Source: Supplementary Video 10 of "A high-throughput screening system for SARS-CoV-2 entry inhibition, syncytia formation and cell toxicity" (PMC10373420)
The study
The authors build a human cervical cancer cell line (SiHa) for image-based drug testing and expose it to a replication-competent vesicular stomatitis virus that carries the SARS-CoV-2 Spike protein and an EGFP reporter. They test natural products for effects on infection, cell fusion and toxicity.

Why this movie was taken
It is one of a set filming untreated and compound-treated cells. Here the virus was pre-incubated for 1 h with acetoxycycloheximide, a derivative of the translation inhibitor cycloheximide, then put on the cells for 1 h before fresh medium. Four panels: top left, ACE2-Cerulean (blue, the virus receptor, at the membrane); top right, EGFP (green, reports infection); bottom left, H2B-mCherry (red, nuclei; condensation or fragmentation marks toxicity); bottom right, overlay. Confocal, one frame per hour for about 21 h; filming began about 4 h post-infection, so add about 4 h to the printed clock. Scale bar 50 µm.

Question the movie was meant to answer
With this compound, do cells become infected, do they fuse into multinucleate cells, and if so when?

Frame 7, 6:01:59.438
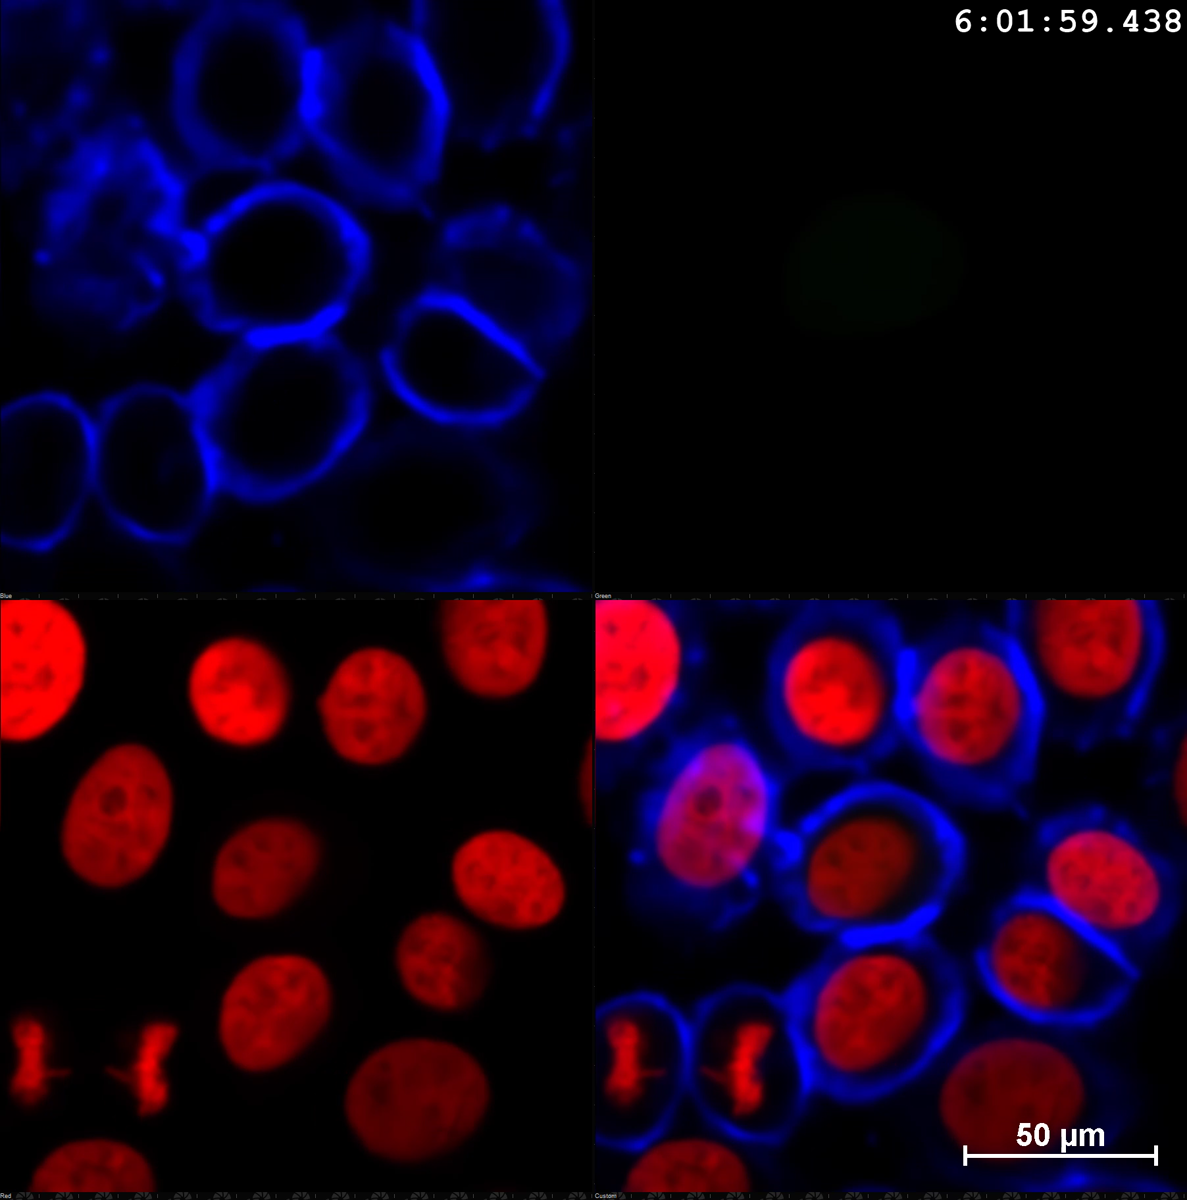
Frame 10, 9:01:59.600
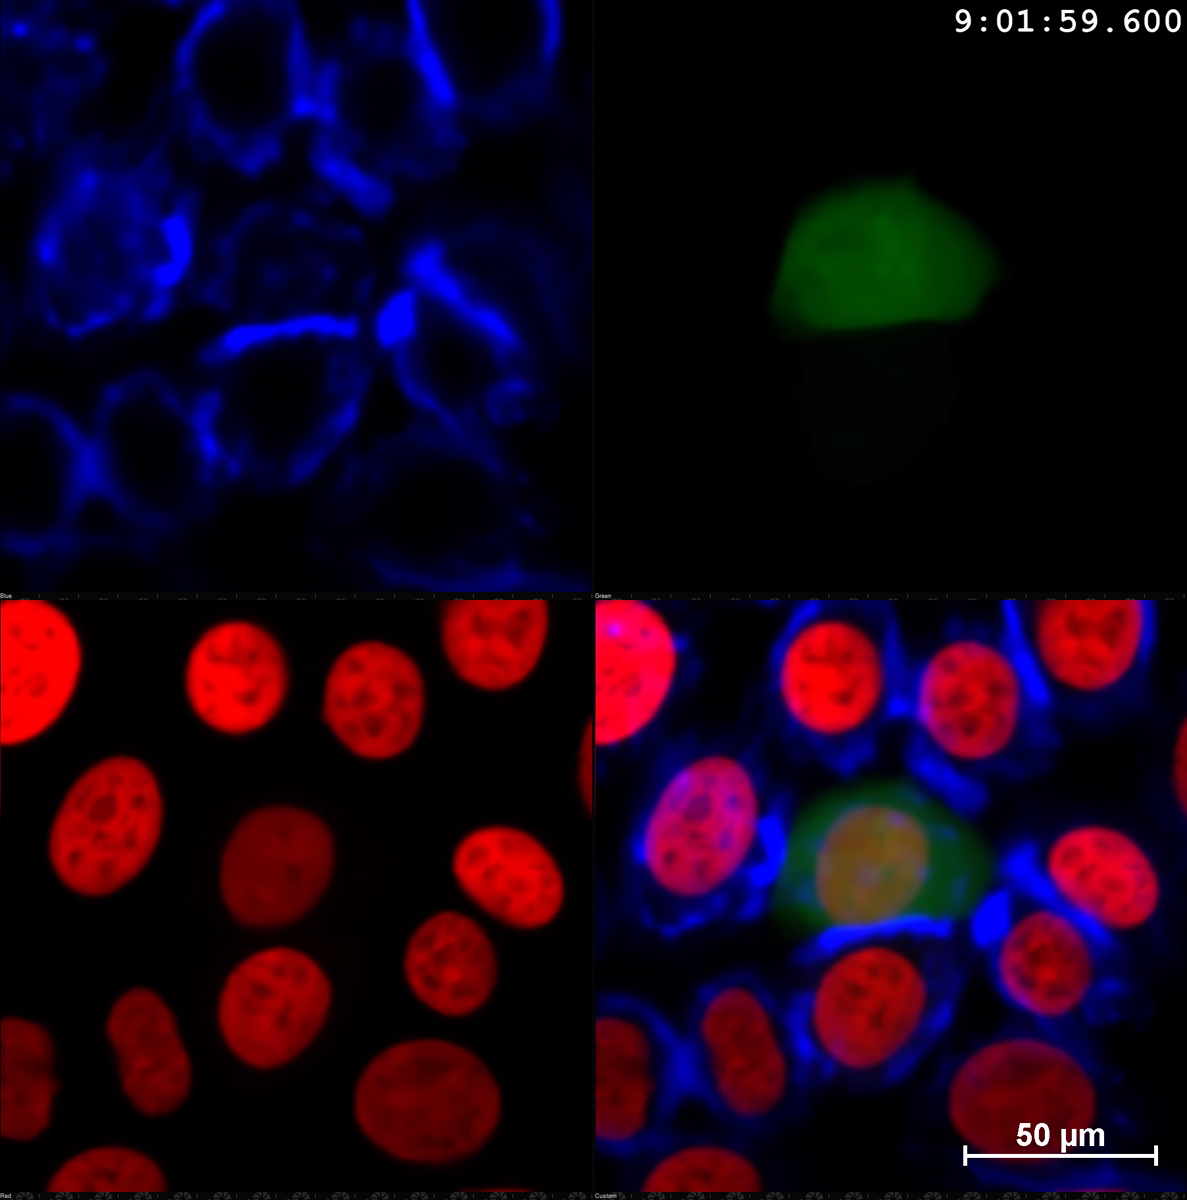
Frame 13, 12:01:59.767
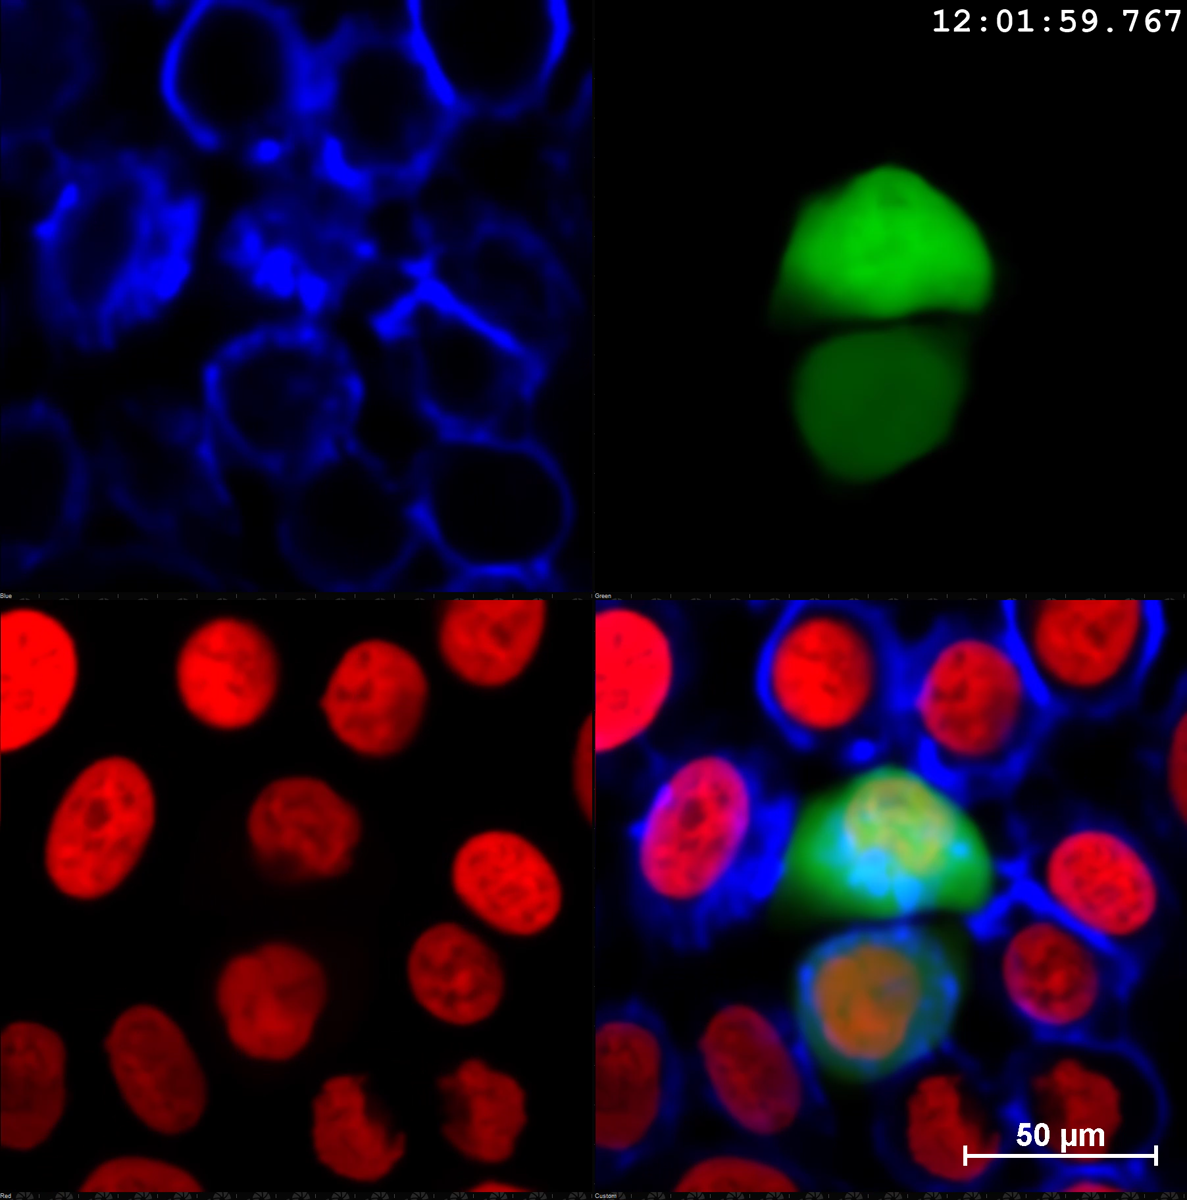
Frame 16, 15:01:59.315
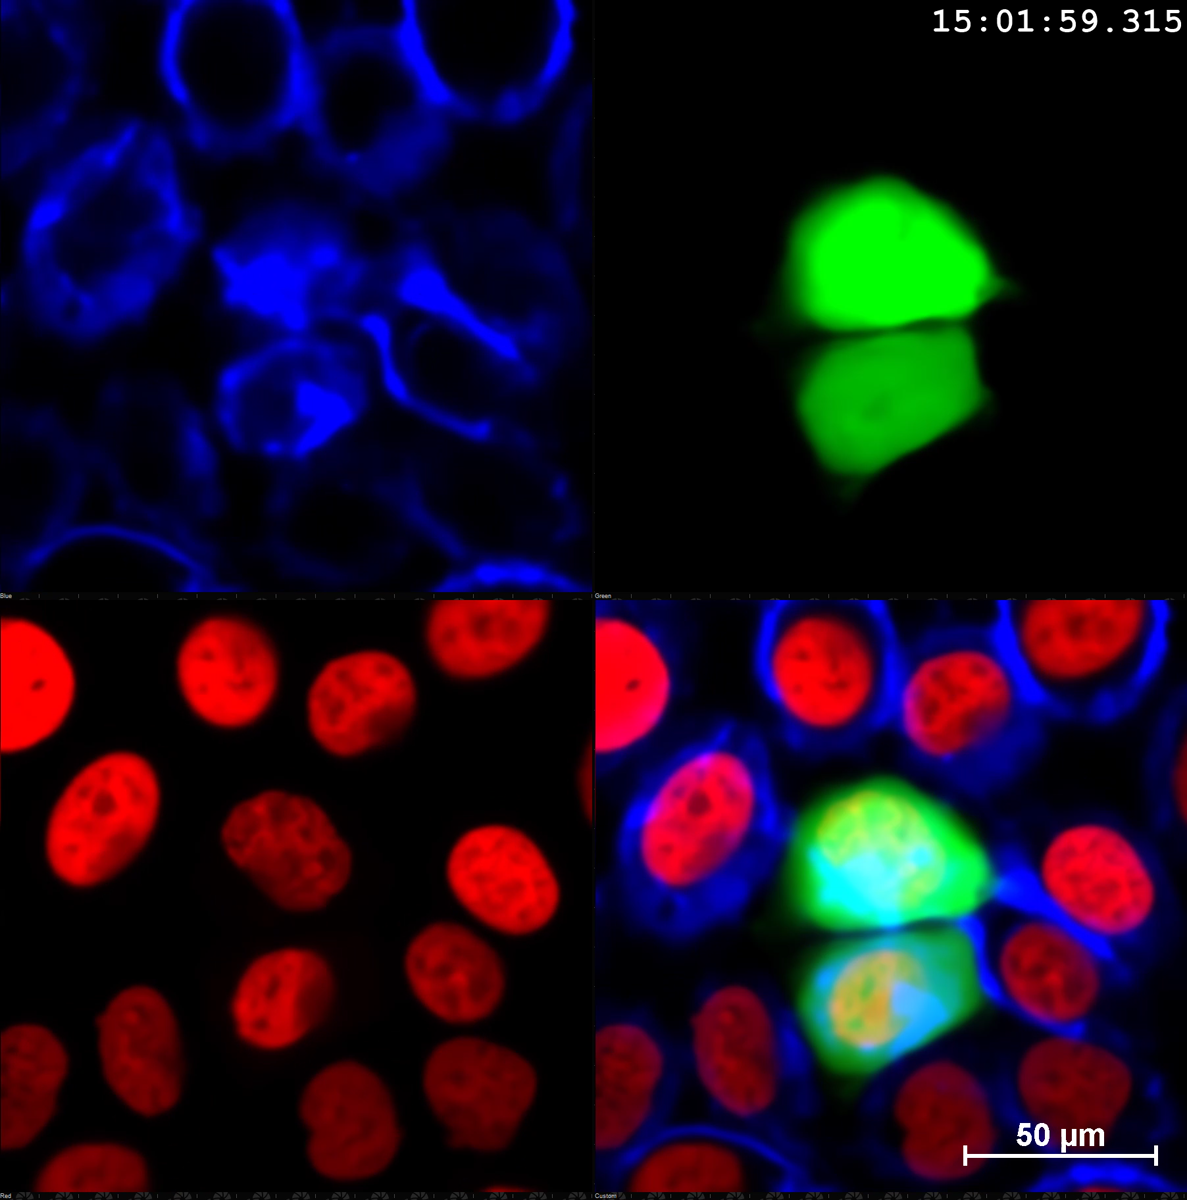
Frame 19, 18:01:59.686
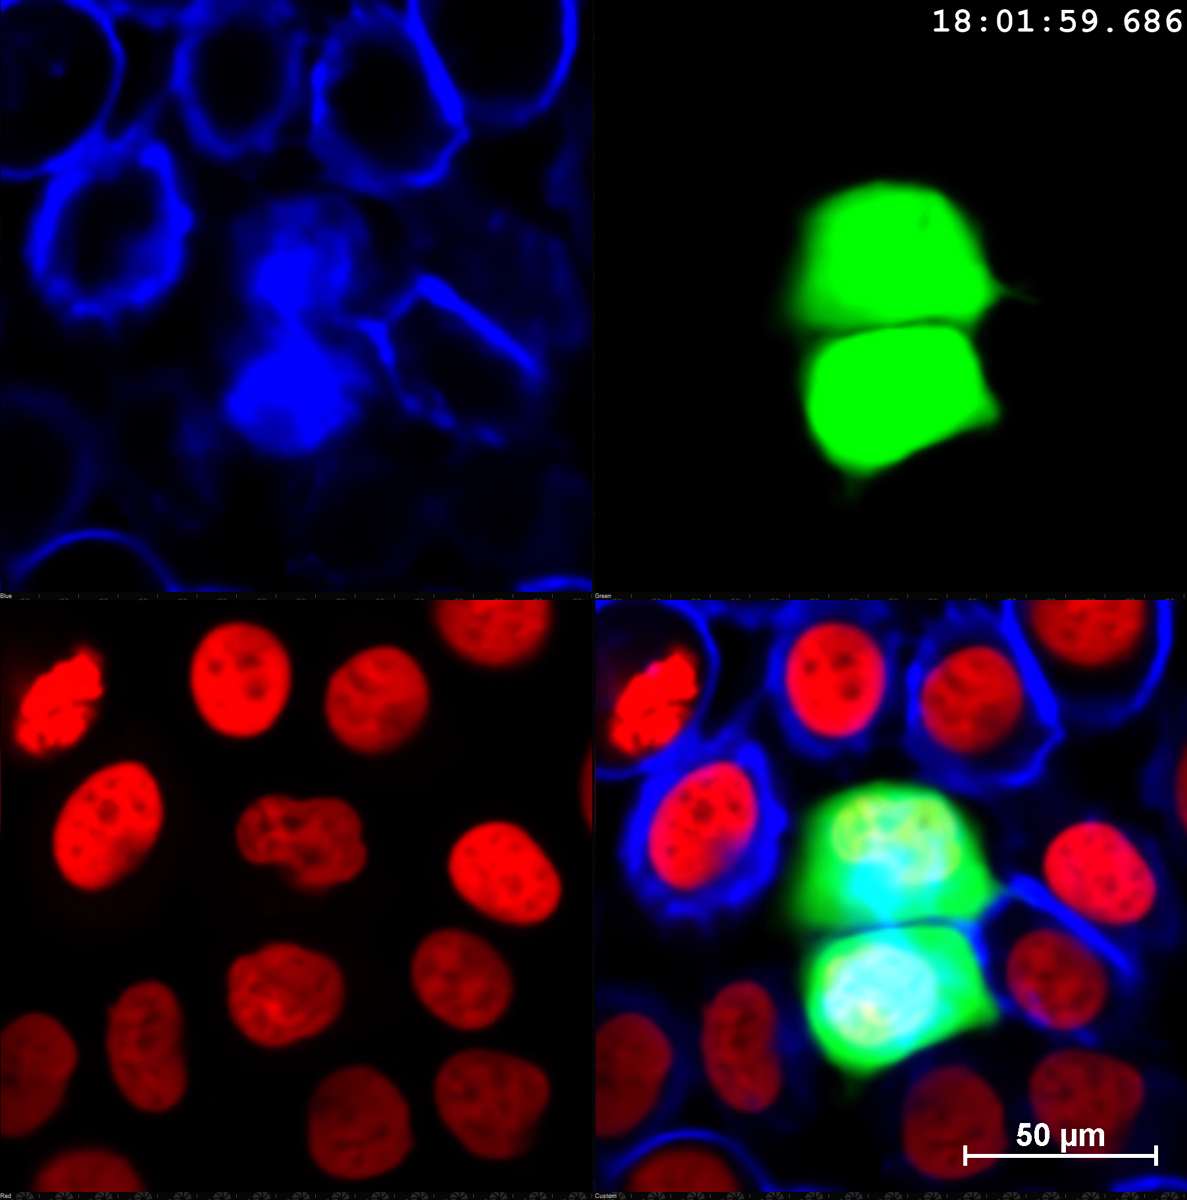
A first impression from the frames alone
Several uninfected neighbours gather ACE2 toward one early infected cell, and the left neighbour later spreads it out again without infection or fusion visible then. Seen: while EGFP in the upper central cell is still rising, the left neighbour, cells above and the right-hand neighbours carry dense ACE2 patches facing it (frames 9-11). The left neighbour's patch weakens from frames 12-13 and its ACE2 returns to a more even rim by frames 14-15, whereas the right-hand wedge persists. Known: Spike-ACE2 binding across cells can cluster receptor. Inference: surface Spike may be functionally present only hours after EGFP becomes visible, and such a receptor synapse may be able to disassemble. Neighbour ACE2 geometry could therefore be an earlier reporter of surface Spike than syncytia. Movement of cell borders or of the optical section could mimic the loss.

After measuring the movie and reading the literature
Neighbours briefly gather virus receptor toward infected cell
Around one infected cell, all five neighbours not yet showing infection shifted the virus's receptor toward it for a few hours; the shift later faded in four of them, though convincingly in only one, and two of the five showed infection about ten hours afterwards.

What this movie cannot show comes first: Spike is not stained, there is no virus lacking Spike, and each hour gives one optical plane. Cause is therefore inference.

The gathering is seen. The central cell's EGFP is measurable from frame 7, and its own ACE2 rim fades by frames 9-10. In frames 9-11, 5 of 5 touching EGFP-negative neighbours shift ACE2 toward it, each with its largest gain within 30 degrees of its direction. By size, 3 of 5 exceed the 95th percentile of uninfected pairs, one equals it and one reaches only the 90th. A simpler facing/opposite ratio did not beat the control, and the left cell was already polarised at frames 3-6. Shared direction and timing carry the case. The lower cell, with a bright band, was already faintly infected and showed no increase.

The letting-go is weak. The normalised signal falls back in 4 of 5, but cleanly only in the upper right cell, whose ring and nuclear background stay steady. In the left cell, the one reported, facing ACE2 stays high through frame 15, and the ratio then drops as the far rim brightens and the section changes. The right wedge persists.

'Uninfected' needs a limit: the left and upper right cells, 2 of 5, become EGFP-positive at frames 21-22. With the paper's 10 h onset this would place their infection near frame 11, when their patches were present. Slow primary infection is not excluded.

In Video 2, 2 of 2 neighbours, chosen for visible caps, build strong caps before their own EGFP, and the caps appear to move inward. Videos 4, 8 and 9 gave 0 of 3 clear cases by eye and were not quantified. In Video 8 neighbours became infected without a clear cap.

The best explanation is a Spike-ACE2 contact synapse, as described in co-cultures (PMC10507024; PMC8104966). Membrane folding and section change remain rivals. The paper's Fig. 3 shows caps without comment, and Fig. 10 plots only fusion onset.

What is left as new is modest: the synapse around a virus-infected cell, in several neighbours at once, over hours and before fusion. That it hands infection on, or is taken apart, is untested; 4 of 7 capping cells in two movies became infected, 3 did not. I give that reading about one chance in six. ACE2 geometry was not earlier than EGFP in the source cell.

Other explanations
1. Focus or section change plus border movement. FOR: L goes from grazing to equatorial; all cells vary hour to hour. AGAINST: five neighbours shift toward one cell; UR's ring and nuclear blue stay steady. About 15% for the gathering, about 65% for L's return.
2. Membrane folding or piling as C enlarges at frames 8-11. FOR: geometry fits; the R/RR wedge partly overlies the older R-RR contact (a check plot). AGAINST: compact patches in L and UR; Video 2 caps form against a rounded source. About 15%; cannot be excluded without z-stacks.
3. Two ACE2 rims summed at contacts. Accounts for part of L at frames 6-7; C's rim is lost before the peak. About 4%.
4. EGFP bleed-through. Patches lie outside the EGFP outline and C is dim in blue at frames 9-10. About 1%.
For the later EGFP of L and UR: slow primary infection is not excluded (about 30%); infection by free virus from C without any role for the patch is also open.

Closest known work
PMC10507024 (opened), the nearest: ACE2-GFP rapidly concentrates where cells meet Spike-transfected cells, growing to 10-20 µm synapse-like clusters, almost immobile by FRAP, RBD-blockable, always before content mixing. Same: contact clustering before fusion. Left as new: it is seen around a VSV-Spike-infected cell in a monolayer, over hours, in several neighbours at once, with loss of the patch in some and no visible fusion of them then.
PMC8104966 (opened): ACE2-Spike synapses, long-lived (minutes), precede fusion pores, often after retraction of a Spike cluster into the ACE2 cell. Differs: no infection, shorter times.
PMC10151465 (search result only): occludin in Spike-mediated cell-to-cell transmission.
PMC3185721 (search result only): HIV virological synapse, analogy.

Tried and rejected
Facing/opposite peak ratio: negative against control, 95th percentile 2.85. First ring measurement failed on an array size, rerun as a check. EGFP bleed-through, drift and repeated frames rejected. 'Left cell evens out by frames 14-15' rejected. 'Earlier reporter than EGFP' rejected for the source cell: EGFP came first (frame 7 against 9). Not done: quantifying Videos 4, 8 and 9; call budget spent. Searches 32, 34 and 38 found no report of ACE2 caps in neighbours of VSV-Spike-infected cells (title and abstract matching only).

